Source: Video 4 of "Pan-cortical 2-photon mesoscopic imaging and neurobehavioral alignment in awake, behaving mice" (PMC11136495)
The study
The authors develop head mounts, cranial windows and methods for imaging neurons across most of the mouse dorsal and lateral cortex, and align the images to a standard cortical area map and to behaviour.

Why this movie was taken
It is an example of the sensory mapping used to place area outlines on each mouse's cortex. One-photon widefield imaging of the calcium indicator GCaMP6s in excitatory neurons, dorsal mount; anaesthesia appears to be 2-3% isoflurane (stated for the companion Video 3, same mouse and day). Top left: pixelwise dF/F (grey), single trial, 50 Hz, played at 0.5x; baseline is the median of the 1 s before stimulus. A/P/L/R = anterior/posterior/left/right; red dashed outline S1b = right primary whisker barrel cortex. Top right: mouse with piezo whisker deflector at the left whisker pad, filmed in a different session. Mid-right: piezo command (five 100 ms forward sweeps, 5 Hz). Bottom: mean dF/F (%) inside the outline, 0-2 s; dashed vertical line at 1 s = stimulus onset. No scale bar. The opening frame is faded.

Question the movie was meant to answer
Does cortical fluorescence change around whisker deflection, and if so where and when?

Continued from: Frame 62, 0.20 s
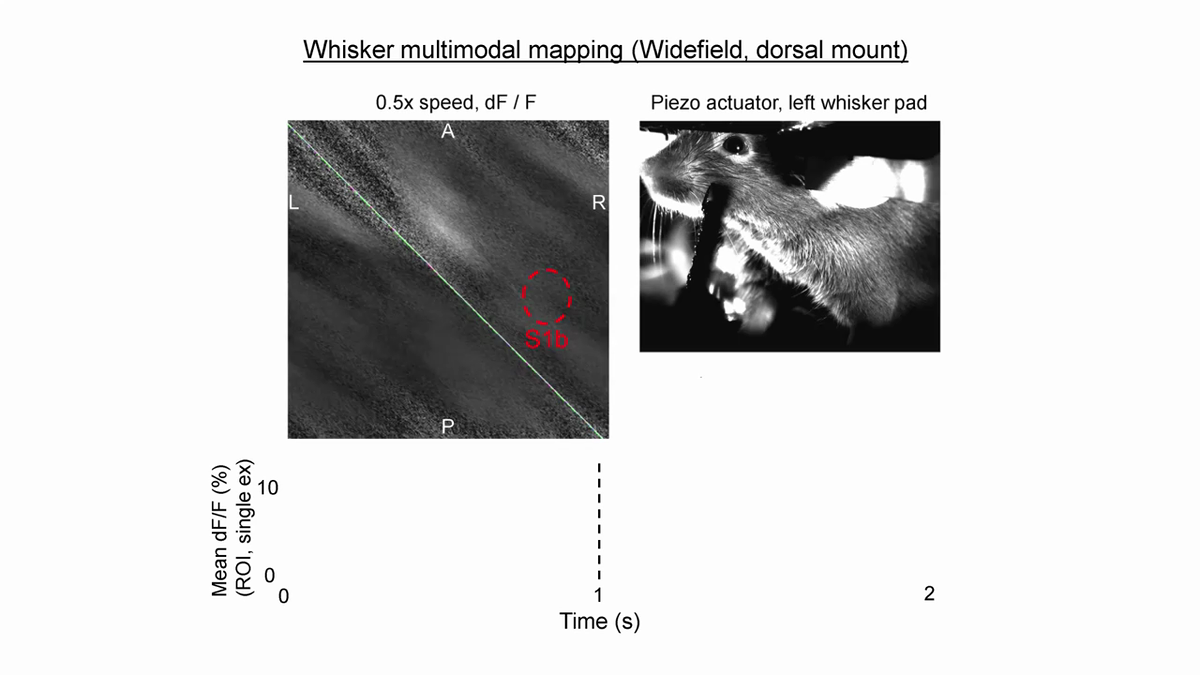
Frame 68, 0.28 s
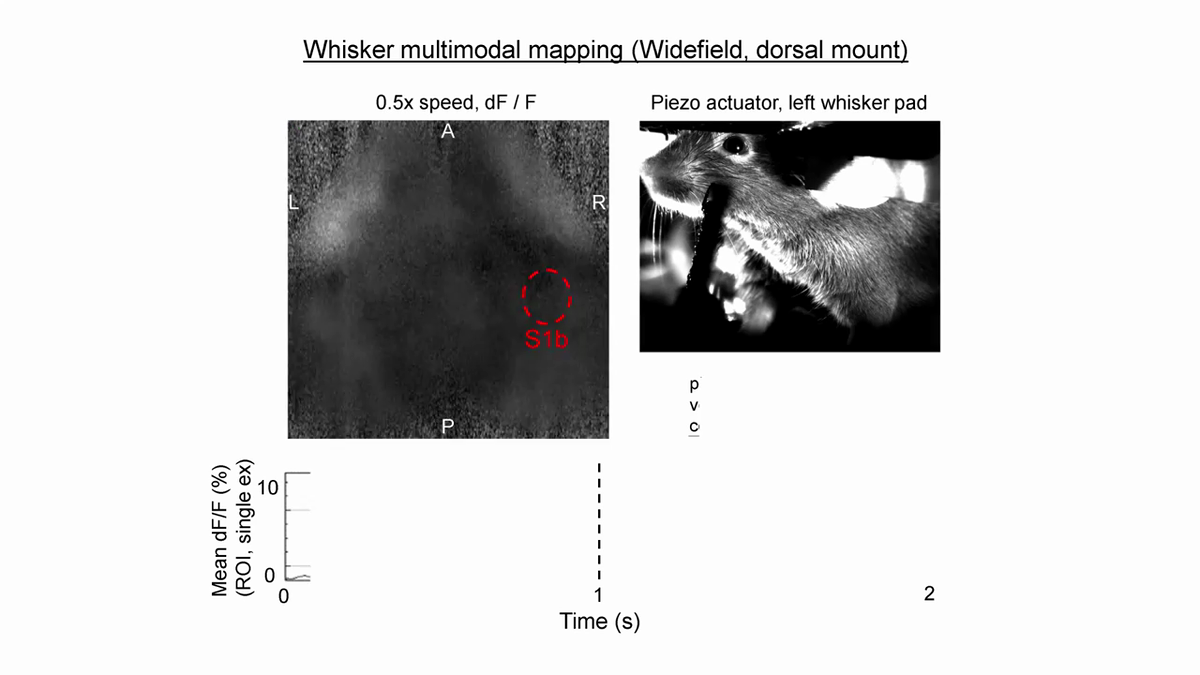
The barrel cortex is at its pre-stimulus baseline: the first roughly 80 ms of the S1b trace lies close to 0%, with only a slight bump, and onset is still about 0.9 s of recording away. The tissue inside the outline is as dark as its surroundings, so its excitatory neurons show no large synchronous calcium rise.

The cortex elsewhere is not uniform. A pale zone lies along the anterolateral margin of each hemisphere, stronger on the left. With no whisker stimulus yet, this is probably spontaneous activity under isoflurane, shared between hemispheres through callosal or subcortical coupling. Blood-volume changes or weak fluorescence near the edge of the exposed cortex could also contribute.

The sudden rearrangement is the loss of the image shear, not spreading activity. The patch and strip in my earlier notes were probably sheared views of such lateral zones, so their positions, and the grey I read inside S1b, should be discarded.

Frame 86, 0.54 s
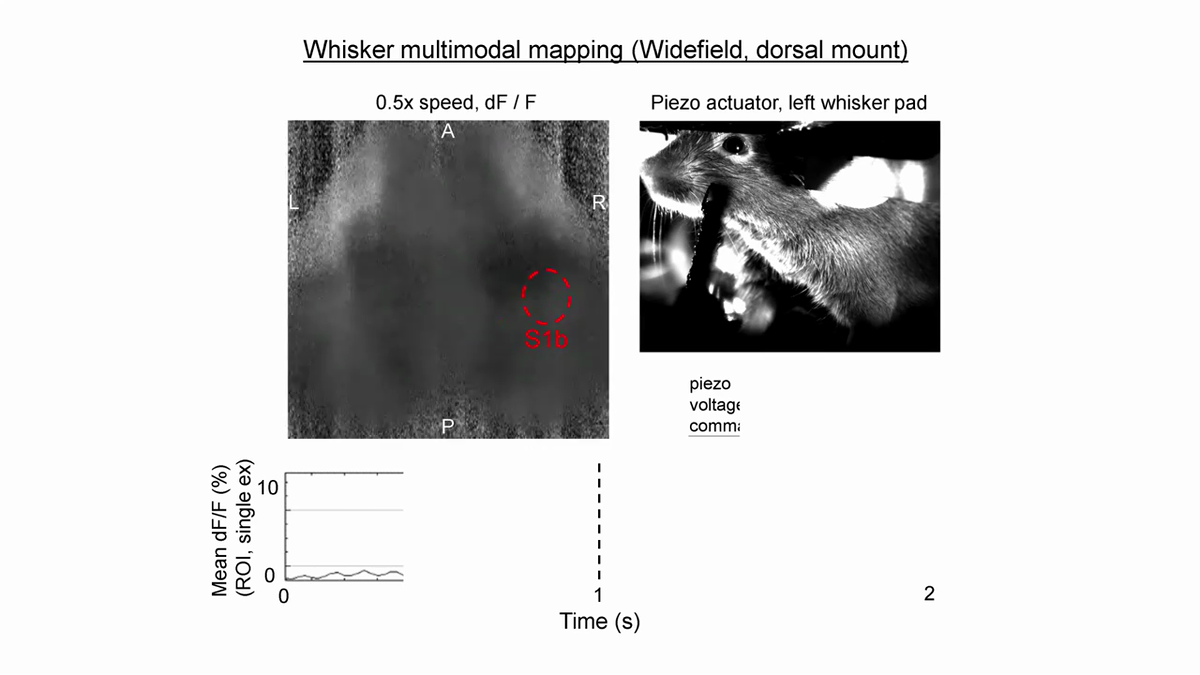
The barrel cortex remains at baseline, with no whisker deflection yet: by the plot's axis about 0.37 s has elapsed, and the S1b trace stays within about 1% of zero. It carries a small, regular ripple, about 11 cycles per second. The same ripple is strongest as roughly symmetric patches on either side of the midline, anterior and medial to S1b, and several times weaker in posterior cortex. That uneven, bilateral pattern argues against lamp flicker and for blood-volume pulsation rather than firing; GCaMP6s would blunt neural signals this fast. The rate is somewhat above the roughly 500-590 heartbeats per minute reported for mice under 1.5% isoflurane [PMC8558381], so the heartbeat reading is probable, not certain.

The darker region just anterior and medial to S1b, with a weaker counterpart on the left, deepens and lightens with this ripple and does not grow steadily, so its darkness is not evidence of reduced firing. The anterolateral zones stay bright in both hemispheres, and anterior medial cortex becomes slightly paler, perhaps a slow spontaneous fluctuation under isoflurane, although blood flow could contribute.

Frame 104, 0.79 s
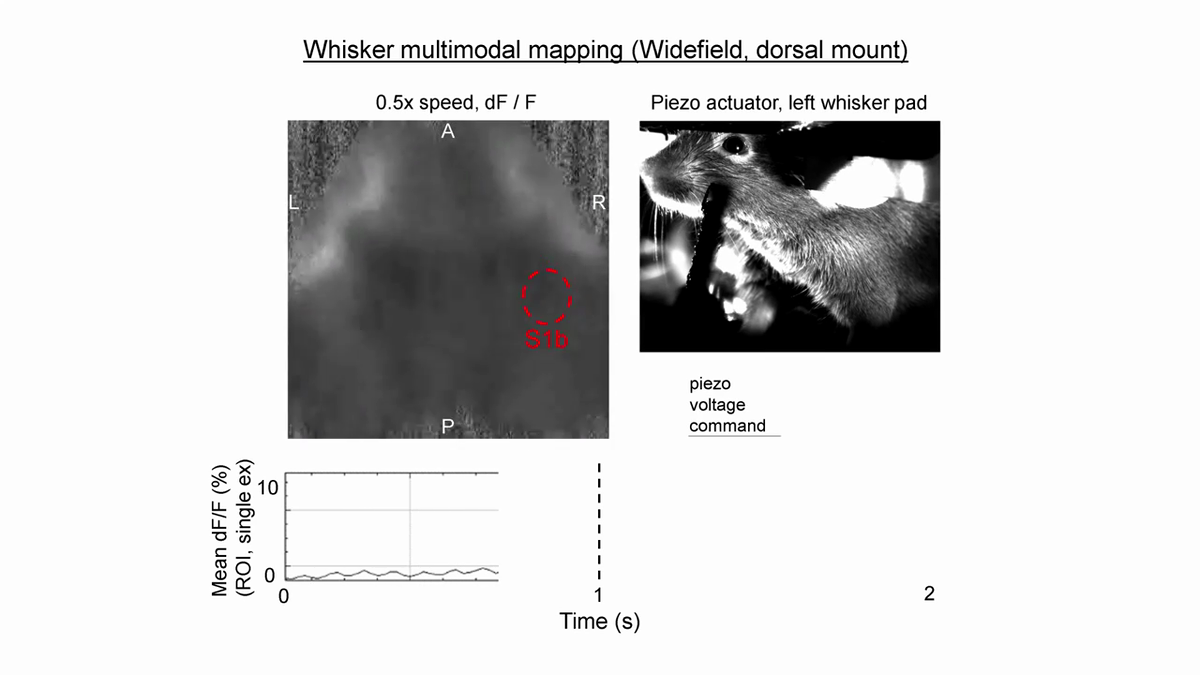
The barrel cortex still has no whisker input to answer: the piezo command is flat and the S1b trace, now at about 0.68 s, stays below 1%. Its ripple of about 11 cycles per second continues on a slight upward drift, far too small and too early to be a sensory response.

The dark region anterior and medial to S1b keeps deepening and lightening with the ripple, and its troughs become shallower until it has nearly gone by the end. The pulsing is probably arterial, since pulsation changes how much light blood absorbs, although there is no heartbeat recording to confirm it. The slower brightening beneath it could be a spontaneous calcium rise or a slow blood-volume change.

The anterolateral zones persist and tighten into bright bands, strongest on the left. Their longer duration and presence in both hemispheres fit spontaneous calcium activity under isoflurane, but blood flow or unstable signal at the tissue margin could also contribute.

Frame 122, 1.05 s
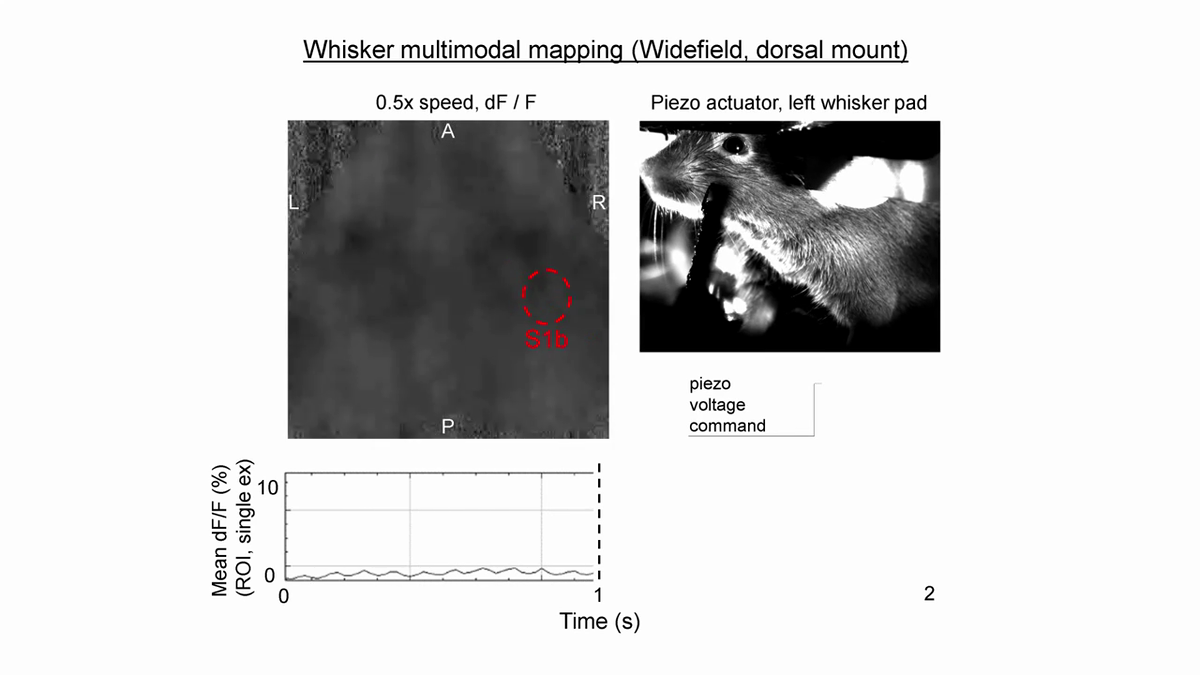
The whisker pathway is only now being driven, and the barrel cortex has not yet answered. The piezo command has just stepped up for the first forward sweep, while the S1b trace, near 0.98 s, stays below 1% with its usual ripple, and the outlined tissue remains dark. The command steps up roughly 60 ms before the trace reaches its onset line, so the displays are offset by too much to measure response latency.

Before that step, the anterolateral zones were already dimming in both hemispheres, and they are now largely gone, so whisker input did not start their decline. The left zone loses about half its excess within roughly 0.1 s and most of it over 0.3 s, brisk for GCaMP6s decay. The zones were also brighter than the rest for most of the second before the stimulus, which a per-pixel median of that same second should not allow. Their steady brightness may therefore reflect an uneven baseline, blood flow or the tissue margin rather than sustained spontaneous firing.

Paired dark spots anterior and medial to S1b return before onset, so they are not stimulus-evoked suppression.

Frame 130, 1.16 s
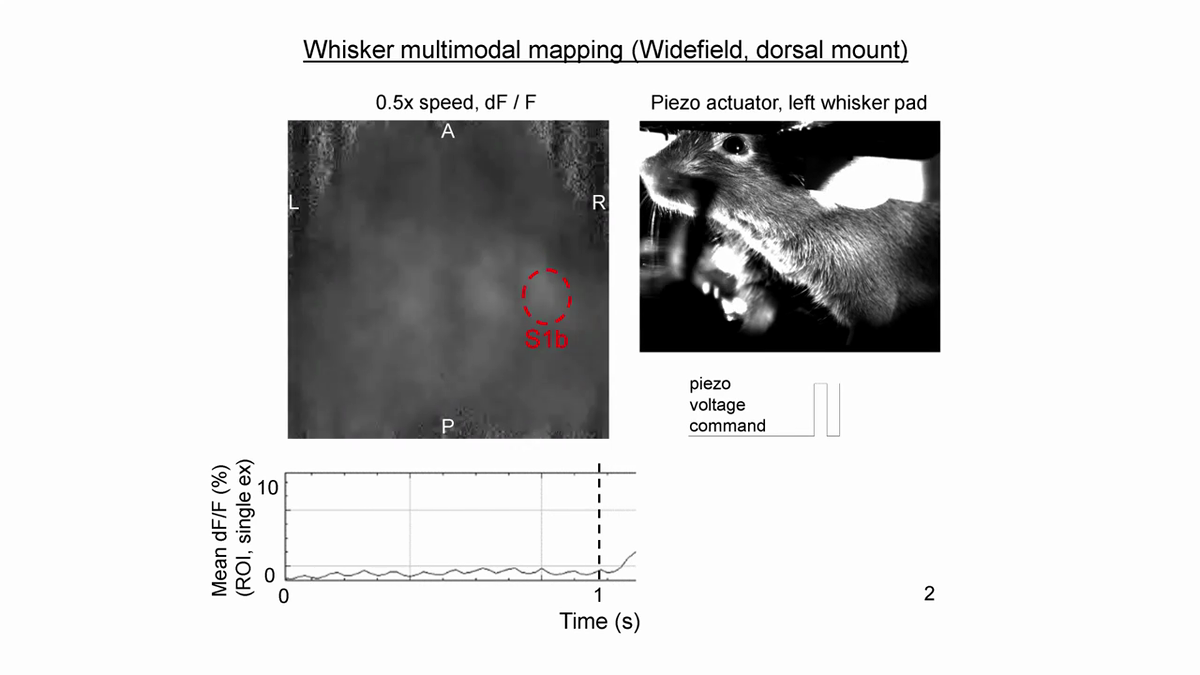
The cortex now shows its first rise after onset, and the right barrel field is already part of it. Mean S1b signal leaves its ripple about 50 ms after the onset line and reaches nearly 3% by 0.12 s, larger than any earlier pulsation. The line sits slightly before the middle of the evenly ruled plot, so the true latency may be tens of milliseconds shorter. The signal was already climbing before the second command step, so it most likely follows the first sweep. Firing that lets calcium into excitatory neurons is the likely source; evoked blood-volume changes usually take longer.

Central cortex brightens in both hemispheres almost together, with three foci: S1b, a patch medial to it, and a left patch mirroring that medial one. They emerge within one or two 20 ms camera frames of each other and gain similar amounts, while tissue opposite S1b gains less than a third as much and anterior cortex stays darker. Activity may have spread through corticocortical and callosal axons faster than 50 Hz imaging can resolve, or tipped the isoflurane-anaesthetised cortex into a widespread active state. Piezo sound or vibration, or a coincident spontaneous wave, could also contribute, and one trial cannot show whether S1b led. The deflector also visibly moves, but that film is from another session and cannot time the response.

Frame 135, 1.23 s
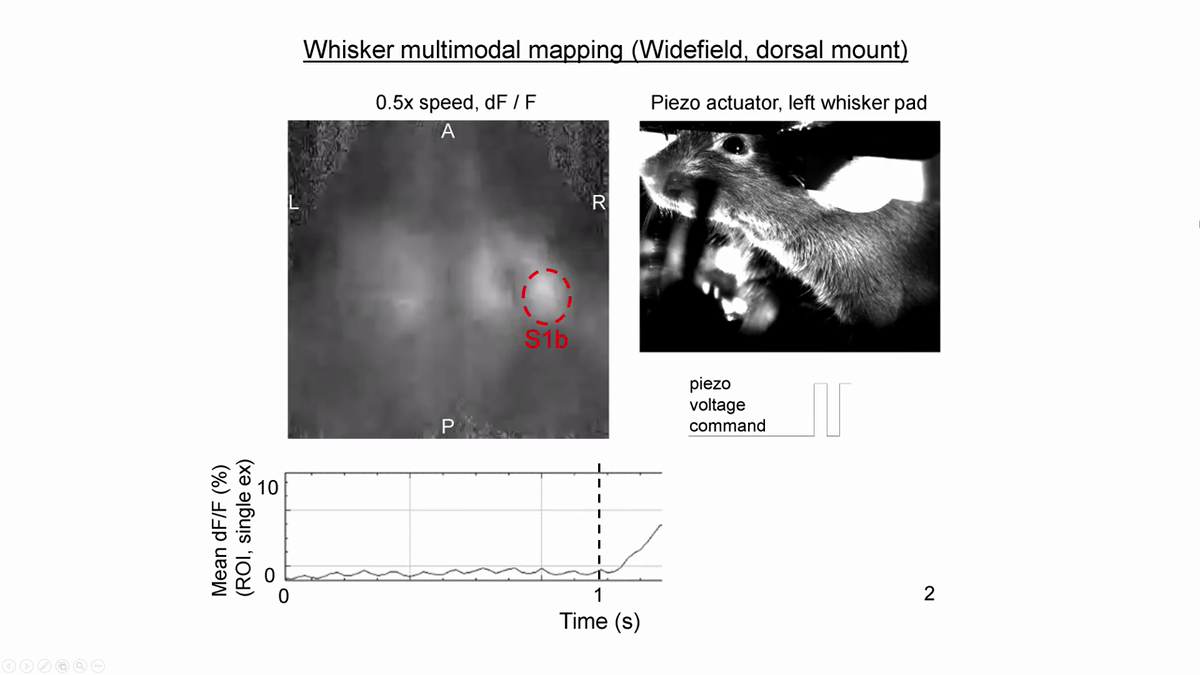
The right barrel cortex now strengthens into the localised response expected from the left whiskers. S1b is a compact focus, level with the brightest tissue in the field, and its mean signal climbs from nearly 3% to 6% by roughly 0.2 s after the onset line. At 5 Hz the second sweep should only be starting by then, so most of this rise probably reflects the first sweep: excitatory neurons fire, local recurrent excitation prolongs the firing, and GCaMP6s is still accumulating its slow signal.

A pale arc links S1b with the patch medial to it, around a darker spot that may be a vessel or weakly driven tissue. The left hemisphere brightens too, with a focus mirroring the medial patch but no comparably distinct spot opposite S1b. That asymmetry favours crossed whisker input over sound or a spontaneous wave alone. Paler strips beside the anterior midline suggest frontal recruitment, and the posterolateral margins begin to brighten, more on the right. Because S1b, the medial patch and the left focus rise together, spread outward from S1b remains undemonstrated.

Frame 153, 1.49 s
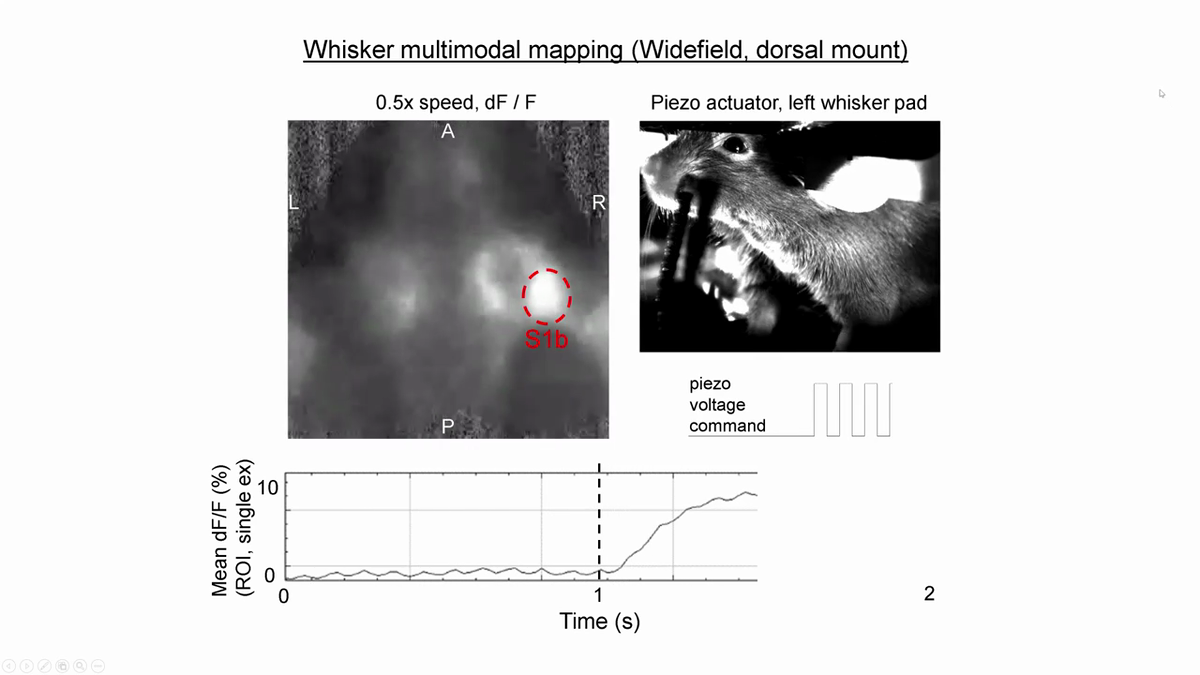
The right barrel cortex is now sustaining its response while left-hemisphere activity recedes. Mean S1b signal climbs from about 6% to 8% by 0.3 s after the onset line, then slows toward 9-9.5% at 0.5 s, and the outlined tissue becomes the brightest in the field. The second and third sweeps add no separate 5 Hz steps. GCaMP6s probably sums calcium across sweeps, while adaptation of thalamocortical input and inhibition may limit each new volley. The small ripple on the rise keeps a period near 0.09 s, so it is probably pulsation and not sweep-by-sweep firing.

The left-hemisphere brightening peaks early in the interval and then shrinks to a weaker focus, while the medial arc strengthens, which supports crossed whisker input. The posterolateral patches also strengthen, the right one about doubling. The right patch, adjoining S1b laterally, could be secondary somatosensory cortex, which whisker input reaches about 3 ms after S1 [PMC6972923]; auditory cortex responding to piezo sound could explain patches on both sides, and edge signal or blood flow could contribute. The command display now leads the trace by about 0.1 s.

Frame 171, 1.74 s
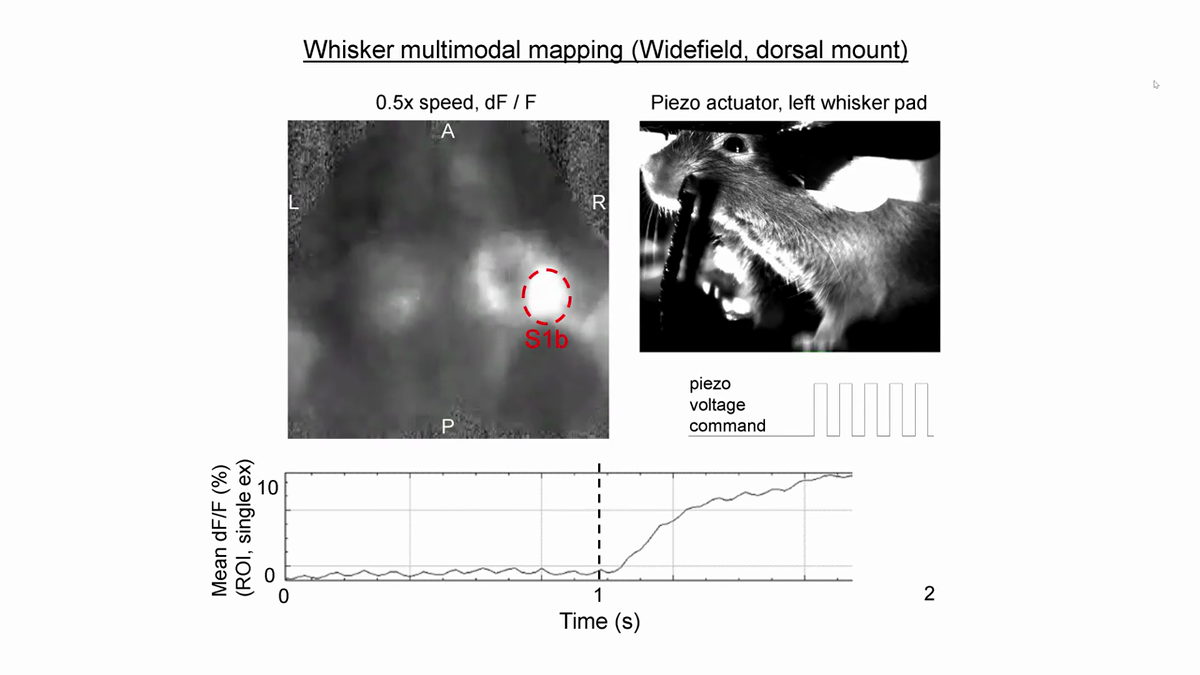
The right barrel cortex is still adding to its response, but slowly: mean S1b signal climbs from just over 9% to about 11% by 0.7 s after the onset line, then flattens to 0.8 s. Much of this gain comes in one brief rise just after 0.6 s on the plot. The fourth sweep is due then at 5 Hz and may have evoked another volley of firing, but the drawn onset line is uncertain by about 50 ms, so the rise could also precede that sweep; a pulsation upstroke or spontaneous upswing could add to it. Blood volume typically begins rising by now and absorbs light, so it could mask part of the calcium signal.

The command shows all five sweeps complete, but it leads the trace, so the flattening is not yet recovery after stimulation. S1b remains the strongest focus and is now almost uniformly white. The medial arc and left focus dip together early in the interval and recover, and the right posterolateral patch gains about a quarter. The forelimb movement belongs to the separately filmed session and cannot explain this cortical activity.

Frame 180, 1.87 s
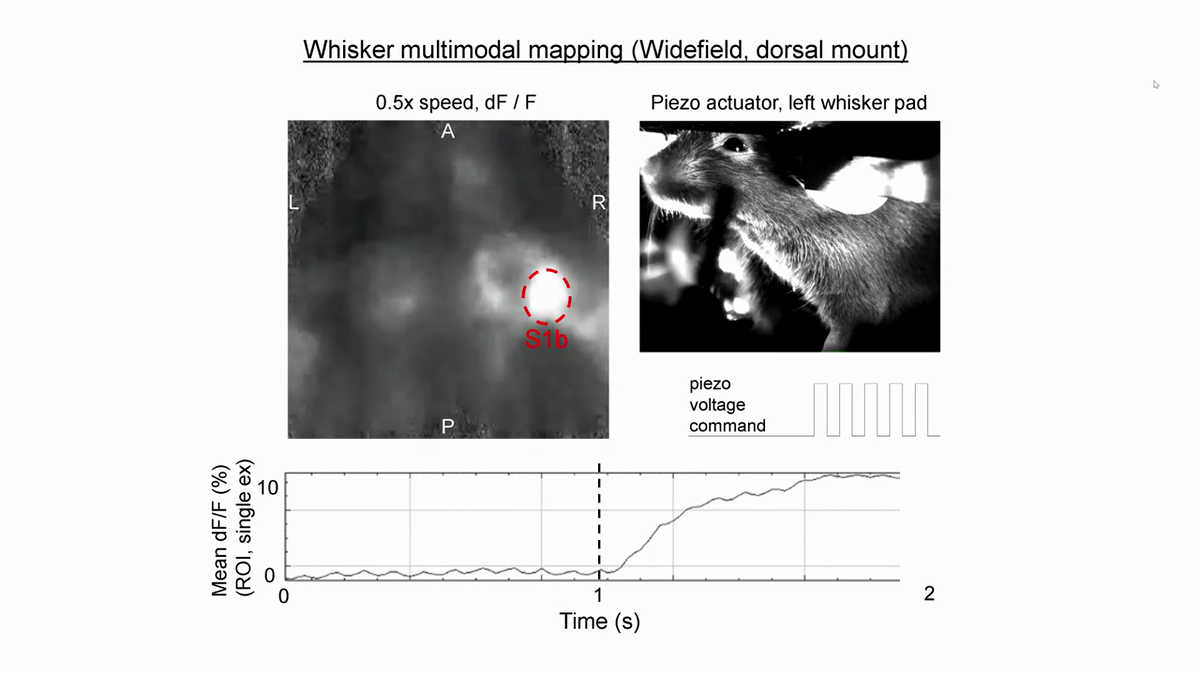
The right barrel cortex has stopped gaining signal and is holding its response. Mean S1b signal stays near 11%, with only small pulsation-like ripples, from about 0.8 to 0.96 s after the onset line. At 5 Hz the fifth sweep should run from 0.8 to 0.9 s, so it adds no distinct step. Adapted thalamocortical input and inhibition have probably reduced each volley until new calcium roughly balances clearance, though rising blood volume could hide a small increment. The lack of decline near the end of the last sweep does not require continued firing, because GCaMP6s dims slowly.

Around S1b, the left focus becomes weaker and more diffuse and the medial arc loses contrast, while the right posterolateral patch holds steady. This could mean shorter-lived recruitment in those two regions, but both dipped together and recovered about 0.3 s earlier, so it may be another shared fluctuation, from a spontaneous wave or blood flow. S1b itself is white throughout, so only the trace can reveal its plateau. The deflector's swing away from the snout belongs to the other session and cannot mark stimulus offset here.

